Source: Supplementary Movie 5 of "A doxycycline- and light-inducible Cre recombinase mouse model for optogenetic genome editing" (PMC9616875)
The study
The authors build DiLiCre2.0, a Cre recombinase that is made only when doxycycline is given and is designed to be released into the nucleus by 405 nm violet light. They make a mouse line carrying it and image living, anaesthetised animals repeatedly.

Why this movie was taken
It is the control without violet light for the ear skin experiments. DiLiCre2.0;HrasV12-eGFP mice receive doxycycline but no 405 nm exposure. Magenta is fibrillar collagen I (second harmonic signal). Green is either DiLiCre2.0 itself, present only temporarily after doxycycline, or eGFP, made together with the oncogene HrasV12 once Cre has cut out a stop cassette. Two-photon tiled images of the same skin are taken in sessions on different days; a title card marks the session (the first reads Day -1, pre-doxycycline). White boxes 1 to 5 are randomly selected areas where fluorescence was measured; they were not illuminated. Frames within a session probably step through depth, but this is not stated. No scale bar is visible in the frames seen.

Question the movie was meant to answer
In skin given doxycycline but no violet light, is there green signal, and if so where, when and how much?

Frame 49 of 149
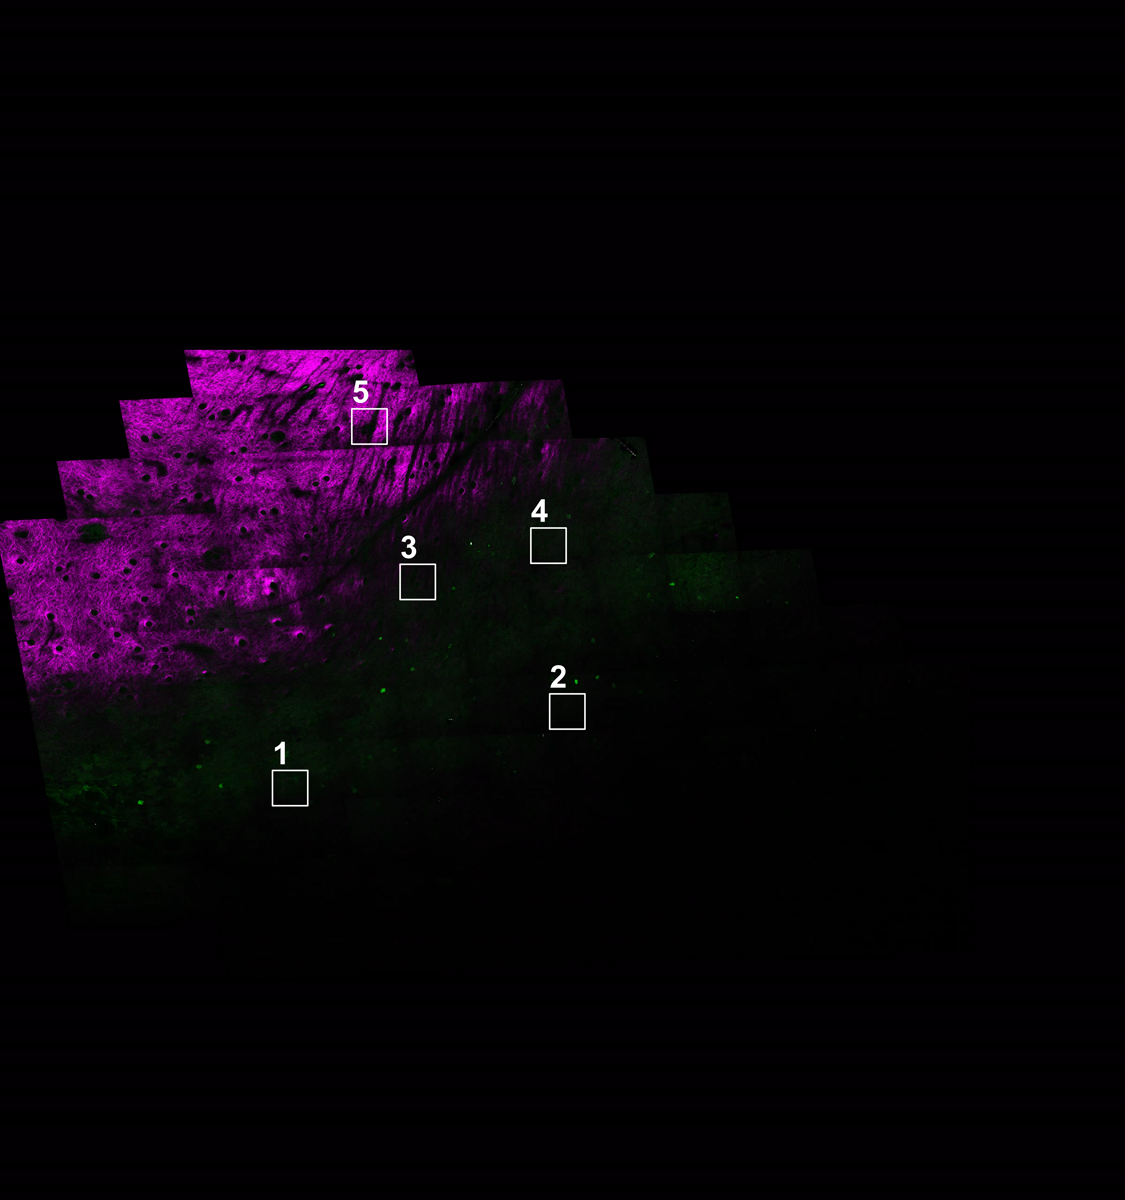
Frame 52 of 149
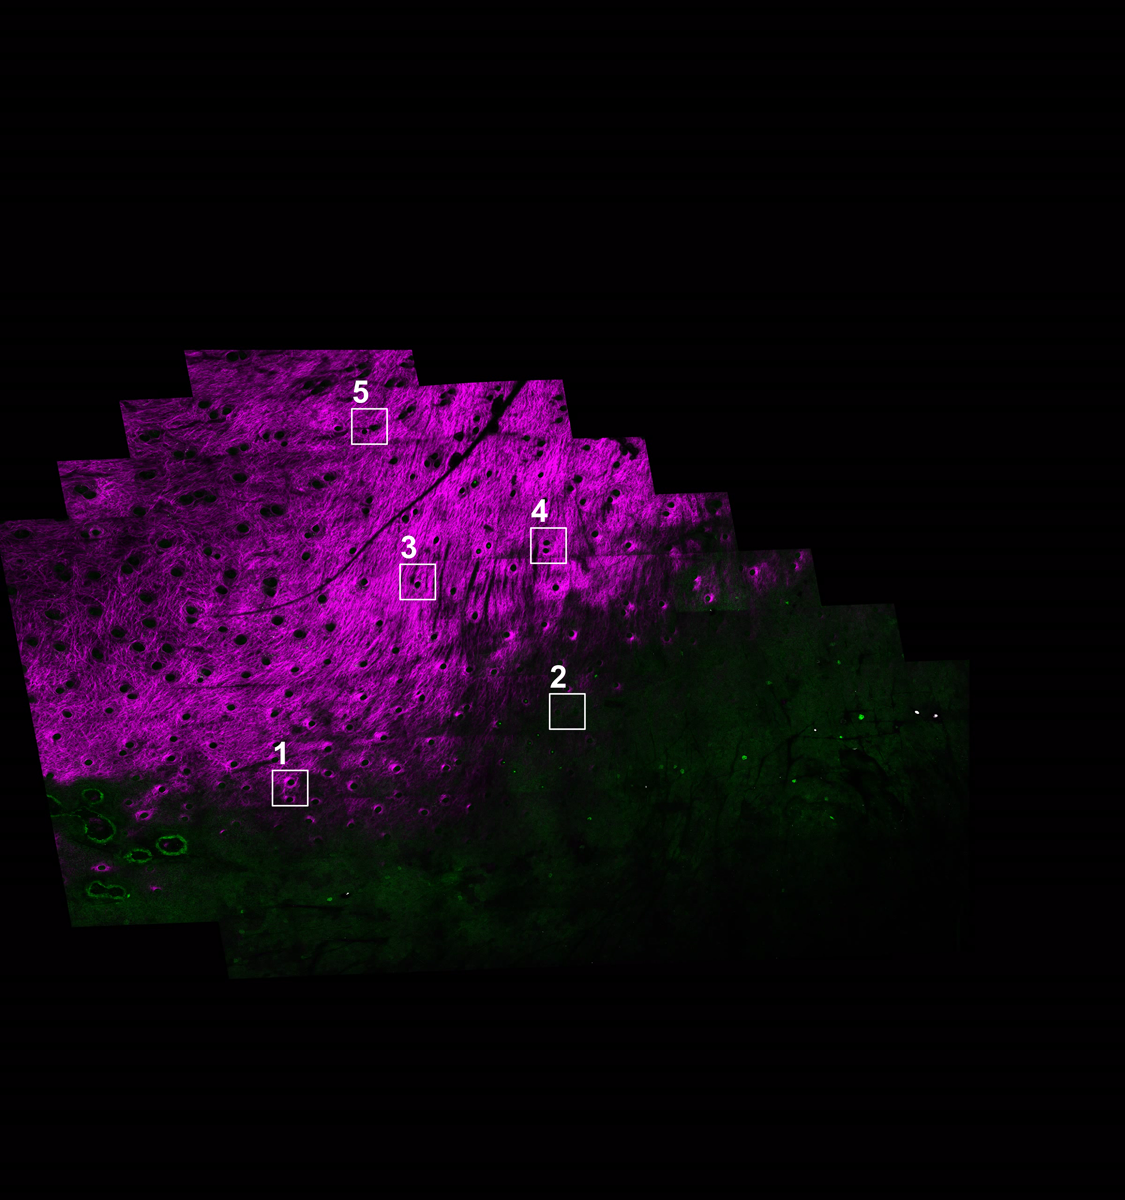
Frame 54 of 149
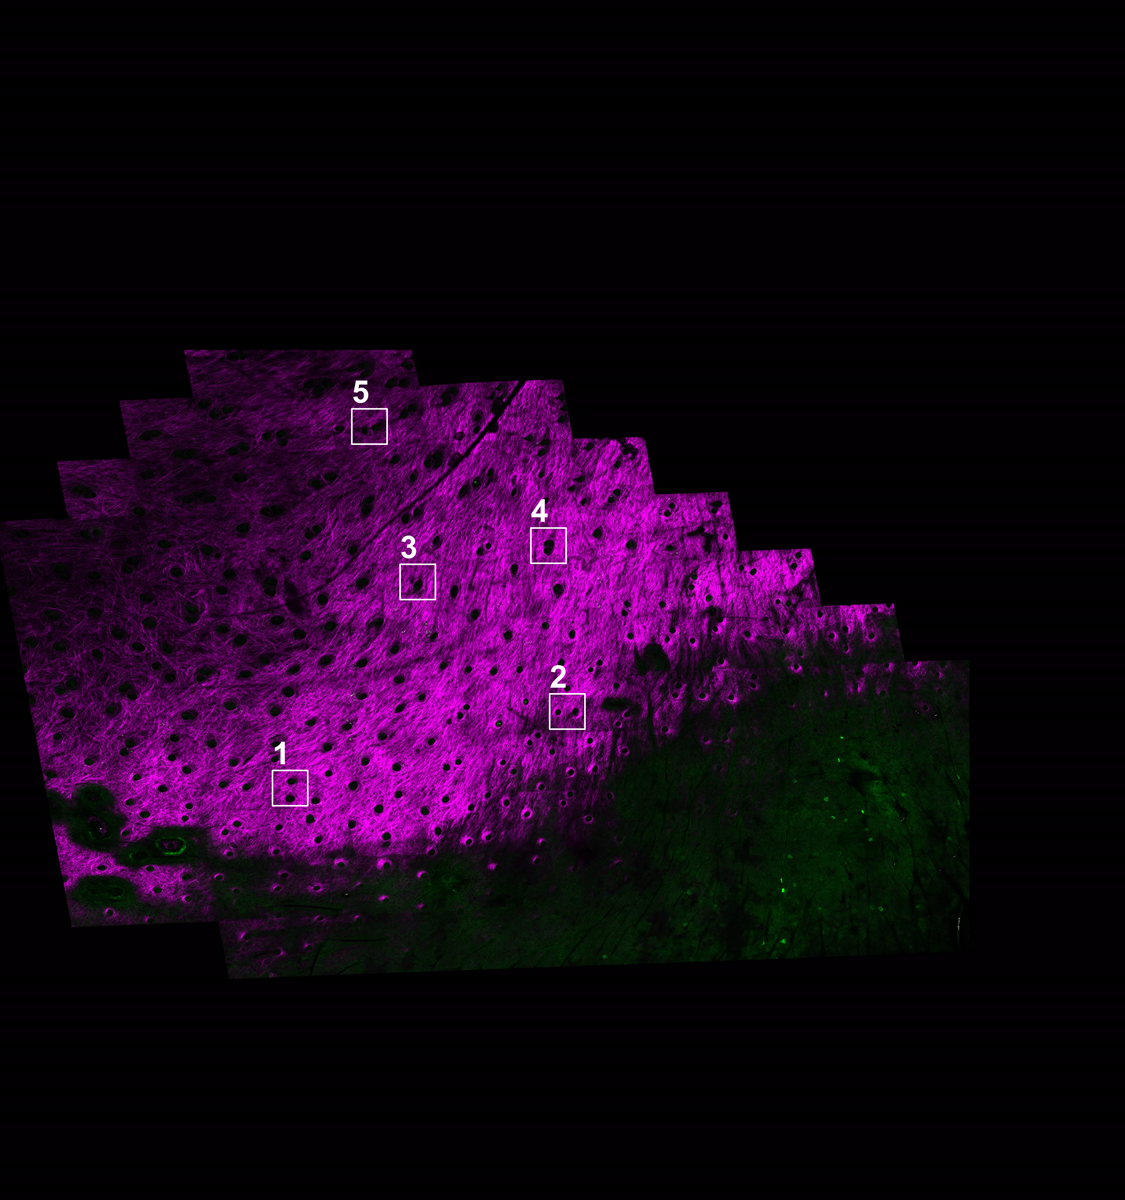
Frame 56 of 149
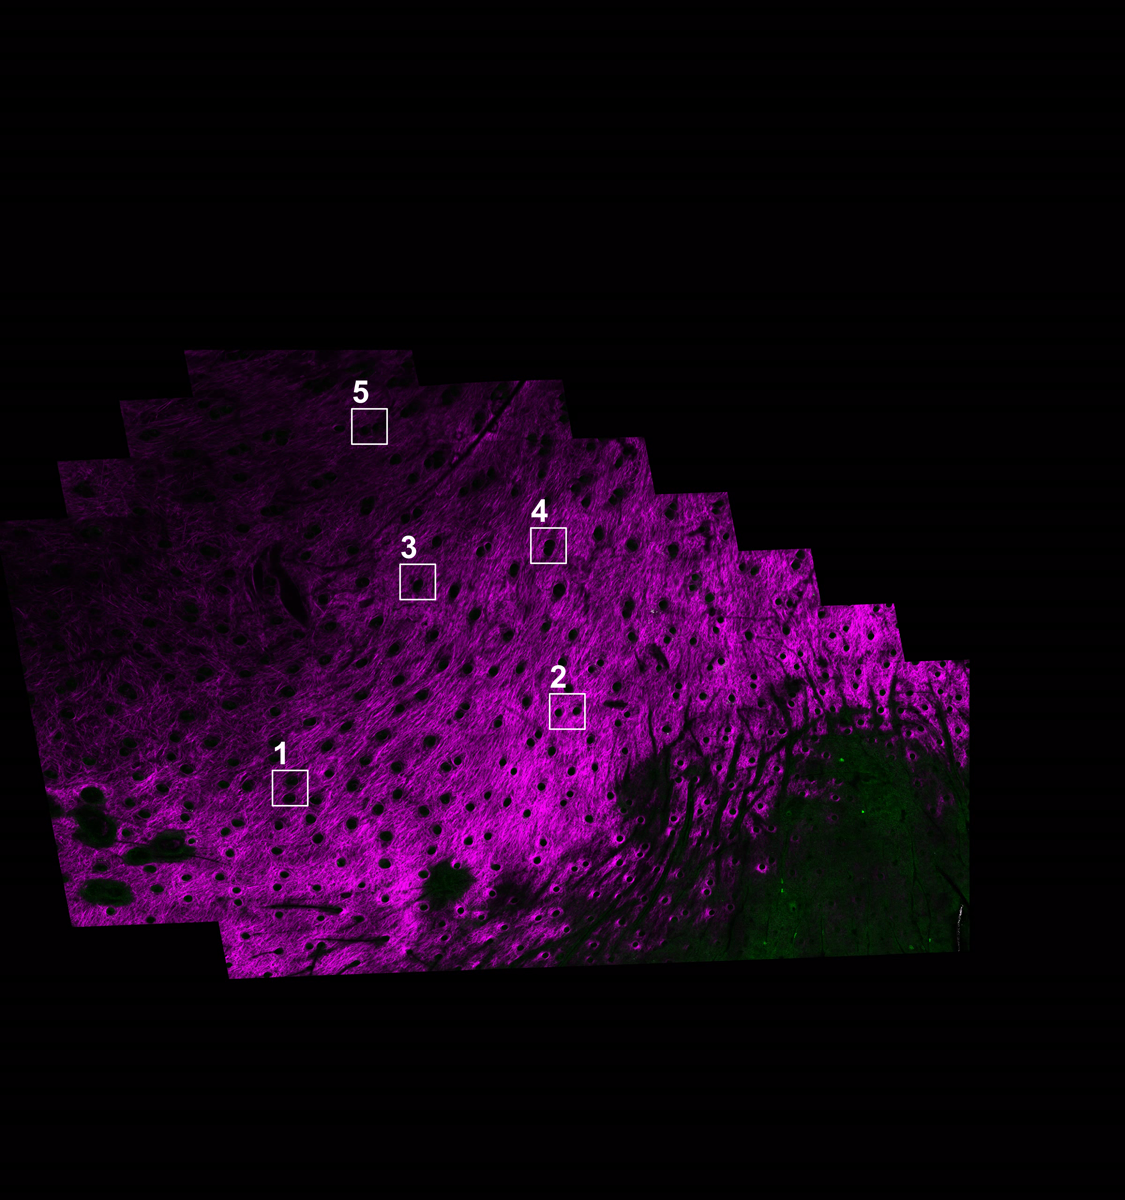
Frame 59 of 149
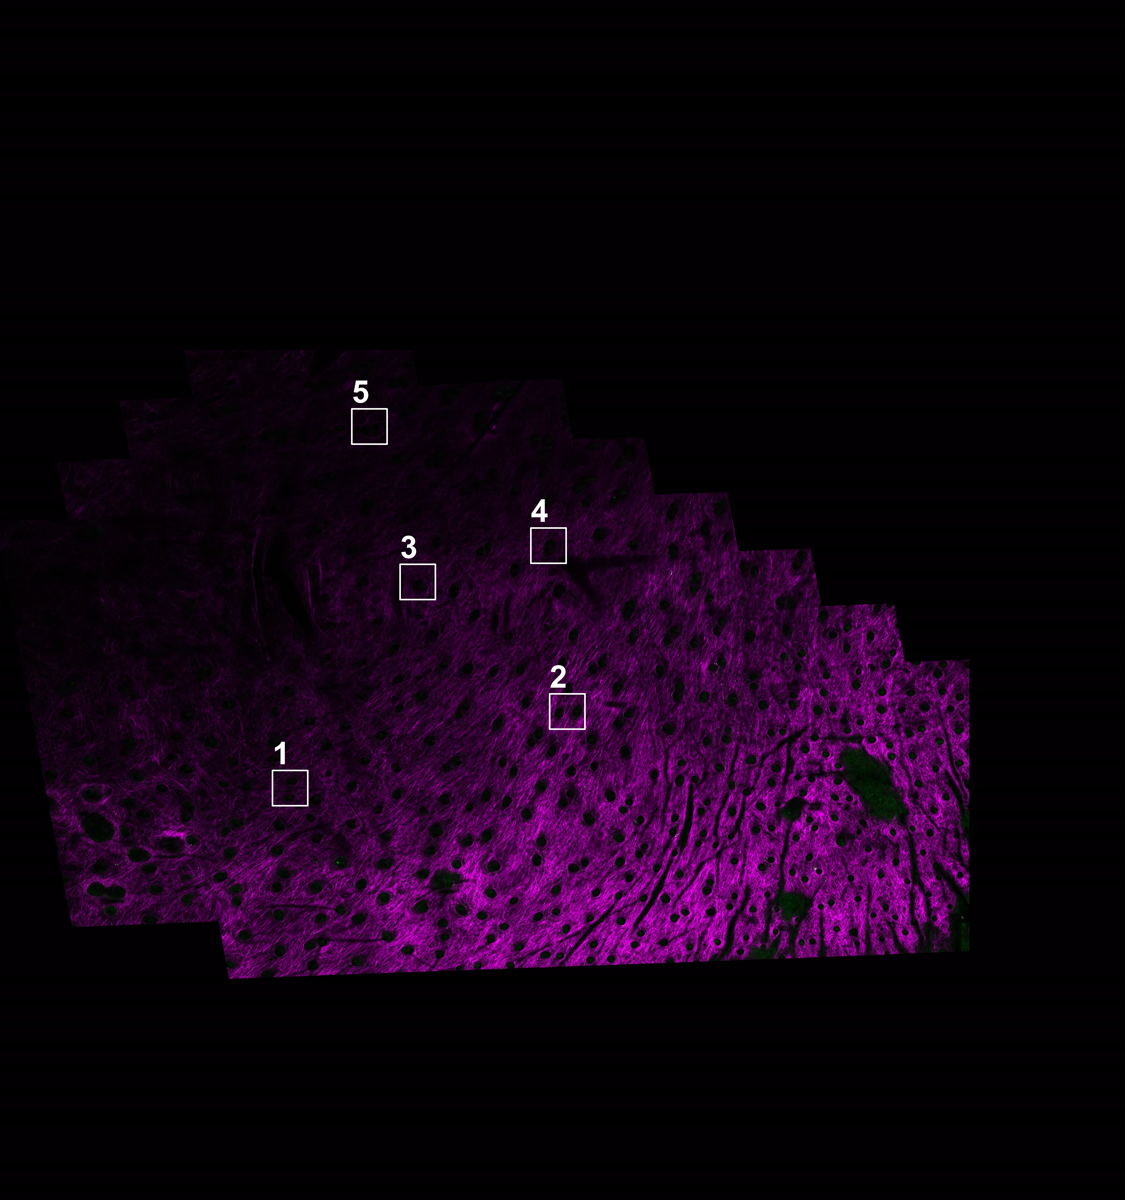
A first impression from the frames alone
Cell-sized epidermal spots outlast the haze, then nearly vanish before Day 8. Seen: round, bright, cell-sized spots lie ahead of the collagen on Day 0. My notes and counts say they stayed at nearly the same density on Day 3, when the haze had fallen almost to baseline, and only a few remained on Day 8. Day 3 is not in the final sheets, so that part rests on the notes. Inference: the haze and the spots have different lifetimes, so they may not be one product in one cell type. The spots could be single keratinocytes that recombined without light and were then shed or outcompeted, long-lived pools of DiLiCre2.0, immune cells or debris. HrasV12 cells are lost from some other epithelia, but that is not shown here. If they are recombined cells, this control has a transient leak that a Day 8 endpoint would miss.

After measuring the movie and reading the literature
Leaky green skin cells fade within a week
In one mouse given doxycycline but no violet light, scattered single green spots in the ear epidermis outlast a diffuse haze to Day 3 (16 of 56 lie where a spot lay on Day 0) and are mostly gone by Day 8, a background leak the authors already describe in their text.

What cannot be tested here comes first: nothing was stained or genotyped, there is no doxycycline-treated Cre-negative animal, and the figure made from this movie, Supplementary Fig. 10, could not be opened. What the spots are, and how they disappear, is therefore inference.

The observation holds. Compact green spots above the collagen number 3 before doxycycline, 70 on Day 0, 36 on Day 3 in a smaller field, and 15 on Day 8: 8, 164, 151 and 40 per megapixel. A second segmentation gives 18, 243, 157 and 24, so the Day 3 plateau is somewhat softer. The haze is back near baseline by Day 3.

Some are the same spots. With Day 3 aligned to Day 0 on hair follicles, 16 of 56 Day 3 spots coincide with a Day 0 spot, against about two in shifted controls. A control that keeps every spot's offset from a follicle also gives about two, so fixed follicle signal does not explain it, and only 3 of 91 Day 0 sites held a spot before doxycycline. The other 40 are unmatched: new, moved or missed.

In Movie 4, outside the illuminated boxes, density is 0, 92, 504, 489, 248 and 141 per megapixel on Days -1, 0, 2, 3, 5 and 8. Day 2 spots are re-found on Day 3 (83 of 333, control 32), but Day 3 spots are not re-found on Day 5 above the control maximum. The fall repeats; the rise after Day 0 does not match Movie 5.

The best explanation is the authors' own: background recombination in a small fraction of suprabasal keratinocytes, lost as the epidermis renews. The haze would be DiLiCre2.0, which they say vanishes in 24-36 hours, and the lasting spots eGFP. Against it, spots are bright earlier than the 48 hours given for light-induced eGFP, and matched spots did not get closer to the skin surface, so outward transit was not seen. Competition is not needed; in another model HrasG12V cells win in uninjured epidermis.

A Day 8 endpoint would miss most of these spots but not all green signal: deep elongated objects reach 30 per megapixel that day in this one unlit animal, and 452 in Movie 4. I did not find them described for unlit skin, but their identity is unknown. The listed finding itself is real, already in the source paper, and scored low.

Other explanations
1. DiLiCre2.0 itself, high or long-lived in a few cells: about 13%, more for Day 0 spots. For: bright within about a day. Against: near-equal density on Day 3 with the haze gone; 24-36 h lifetime given by the authors.
2. Immune cells, debris, autofluorescence: about 7%. For: no marker. Against: 8/Mpx before doxycycline in Movie 5, 0 in Movie 4; 3 of 91 sites occupied on Day -1.
3. Fixed follicle or hair signal giving false matches: about 2% for most spots. For: slight excess near follicles (21% of Day 3 spots within 4 px, random 10%). Against: follicle-locked control 2.4±1.4 against 16; median spot-follicle distance is random (9.2 against 9.1 px).
4. Competition removing HrasV12 cells: under 5% as main cause. Against: HrasG12V cells outcompete wild-type cells in uninjured mouse epidermis. Not tested here.
5. Display, focus, gain or field differences between days: cannot make the matches, but may alter the Day 0 to 8 ratios; gain is unknown. About 3%.
Cause of the leak, separate from identity: true dark release or room and imaging light. Untested; another photoactivatable Cre mouse recombines in skin under room light.

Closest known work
PMC9616875 (opened): same finding and same explanation, stated for Movie 4. Left over here: counts per day in Movie 5, and 16 of 56 spots re-found. PMC9731692 (passages opened): ePA-Cre mice recombine in skin without deliberate light by 12 weeks; different Cre, room light blamed, no loss over days. PMC9170755 (passages opened): TRE-Cre leaks without doxycycline, mainly in neurons; here the spots follow doxycycline. PMC10322723 (passages opened): HrasG12V cells gain ground in uninjured epidermis. PMC7817173 (passages opened): HrasG12V clones first renew, later differentiate; no leak. PMC7195411 (abstract only): PA-Cre3.0 with less dark leak.

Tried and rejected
Detector without printed result. Counts without the green-only rule pick up collagen edges, and their sign-flipped control was swamped by collagen. Registration on the five boxes alone: 11 of 56, but residuals up to 12 px. Outward movement of matched spots: not kept, since depth below the surface is unchanged. Day 5 to Day 3 matching in Movie 4: not above control. Some Day 8 detections in frame 121 sit in follicles, so 40/Mpx is an upper estimate. Literature searches found no separate report of this leak.

